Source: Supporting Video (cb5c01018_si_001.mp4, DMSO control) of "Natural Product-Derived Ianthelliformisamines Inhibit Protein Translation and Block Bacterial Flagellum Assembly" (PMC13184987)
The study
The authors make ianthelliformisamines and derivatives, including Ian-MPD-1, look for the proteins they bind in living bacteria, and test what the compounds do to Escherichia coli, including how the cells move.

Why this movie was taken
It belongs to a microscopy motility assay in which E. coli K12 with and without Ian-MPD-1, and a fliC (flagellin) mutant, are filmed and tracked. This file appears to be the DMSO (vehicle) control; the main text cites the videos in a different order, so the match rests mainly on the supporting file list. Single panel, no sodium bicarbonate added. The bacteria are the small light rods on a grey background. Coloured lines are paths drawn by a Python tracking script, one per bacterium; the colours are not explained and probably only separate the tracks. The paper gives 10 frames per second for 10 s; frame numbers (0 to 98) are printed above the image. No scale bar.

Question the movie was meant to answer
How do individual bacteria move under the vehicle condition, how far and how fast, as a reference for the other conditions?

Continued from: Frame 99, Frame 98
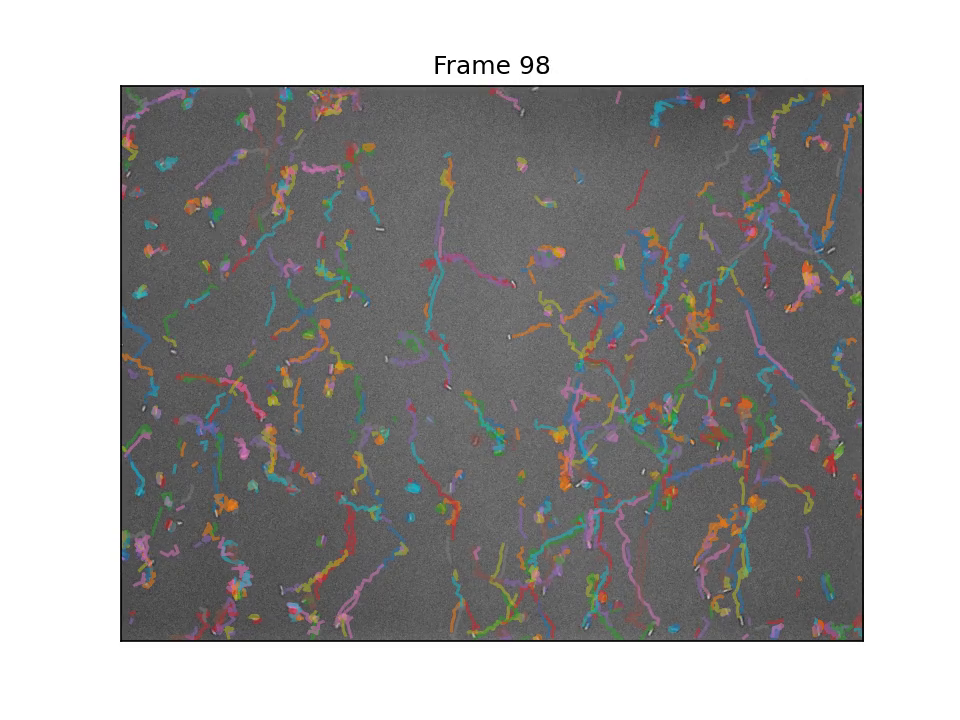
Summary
E. coli swims when proton-driven rotary motors turn flagellin filaments. In other work, a bundle drives runs and a motor reversal produces a tumble. The filaments are not visible here, so motor activity is inferred from cell movement.

In frames 0 to 4 about four in five rods moved less than a quarter of a body length per frame and roughly a fifth swung by more than 20 degrees, while a few, including one just right of centre, advanced about a body length per frame. By frame 22 (nominally 2.2 s) the population was clearly mixed: most cells sat on compact tracks, probably held at the glass or jiggling, and a minority had moved several body lengths. Nearly every traveller in every interval ended nearer the lower edge, and many lay across their paths, so a shared drift of about 2.5 body lengths per second carried unattached cells. Propulsion was added to it: the fastest cells mostly pointed along their paths, some moved sideways independently of their neighbours, and some halted and resumed or turned sharply. This mixture persisted to frame 98. Movement neither clearly started nor stopped across the population, as expected for cells under an unchanging vehicle condition.

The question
The movie answers this partly. Over one second, about three quarters of cells stay within a body length of where they began and about one in eight moves more than 2.5 body lengths, almost always toward the lower edge. If a cell is 2 µm long, the average traveller moves about 5 µm/s, mostly drift. The fastest sustained about 20 µm/s, drift included (near the top, frames 0 to 18; left of centre, frames 56 to 74 and 80 to 98), comparable to runs in other work. There is no scale bar and the frame interval is nominal. Tracks break on fast cells and some cells carry two parallel tracks, so track number and length mislead, and drift prevents equating speed with motor output. In one companion movie of the paper travellers head in all directions and mostly along their own axis, and in the other almost no cell travels, so the one-way drift is a feature of this recording. One control movie cannot show the compound's effect, and its identity as the DMSO control is itself uncertain.

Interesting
1. Surface holding may hide motility. About half of the cells followed for 6 s or longer never leave a span of one body length, yet some of them turn. They could be glued by fimbriae or a flagellum, or simply lack thrust. Confidence is moderate that many are held, low about how. Test with a passivated surface, a fimbriae mutant and labelled flagella.

2. Body direction may separate carried cells from swimmers. At about a quarter to half a body length per frame, half of the travelling rods lie nearly across their path, as did the long central cell while it moved by frame 22. Above about 0.8 body length per frame, two thirds lie within 30 degrees of it. Slow travellers are therefore probably carried broadside while the fastest swim with the current. Faster flow farther from the glass could also raise speeds, but would not by itself explain the alignment as simply. Confidence is moderate. Test with tracer beads, stopped flow, and a protonophore that collapses the proton motive force.

3. A few paths bend sharply, as near the bottom by frame 22, suggesting tumbles. Others look more like snags: left of the lower centre a cell waited well over a second at its corner and left lying across its new path, much longer than a typical tumble (0.14 s on average in other work [PMC3329434]). Confidence is low to moderate. Test with a ΔcheY mutant, which in other work runs smoothly, and a fliC mutant in the same chamber.

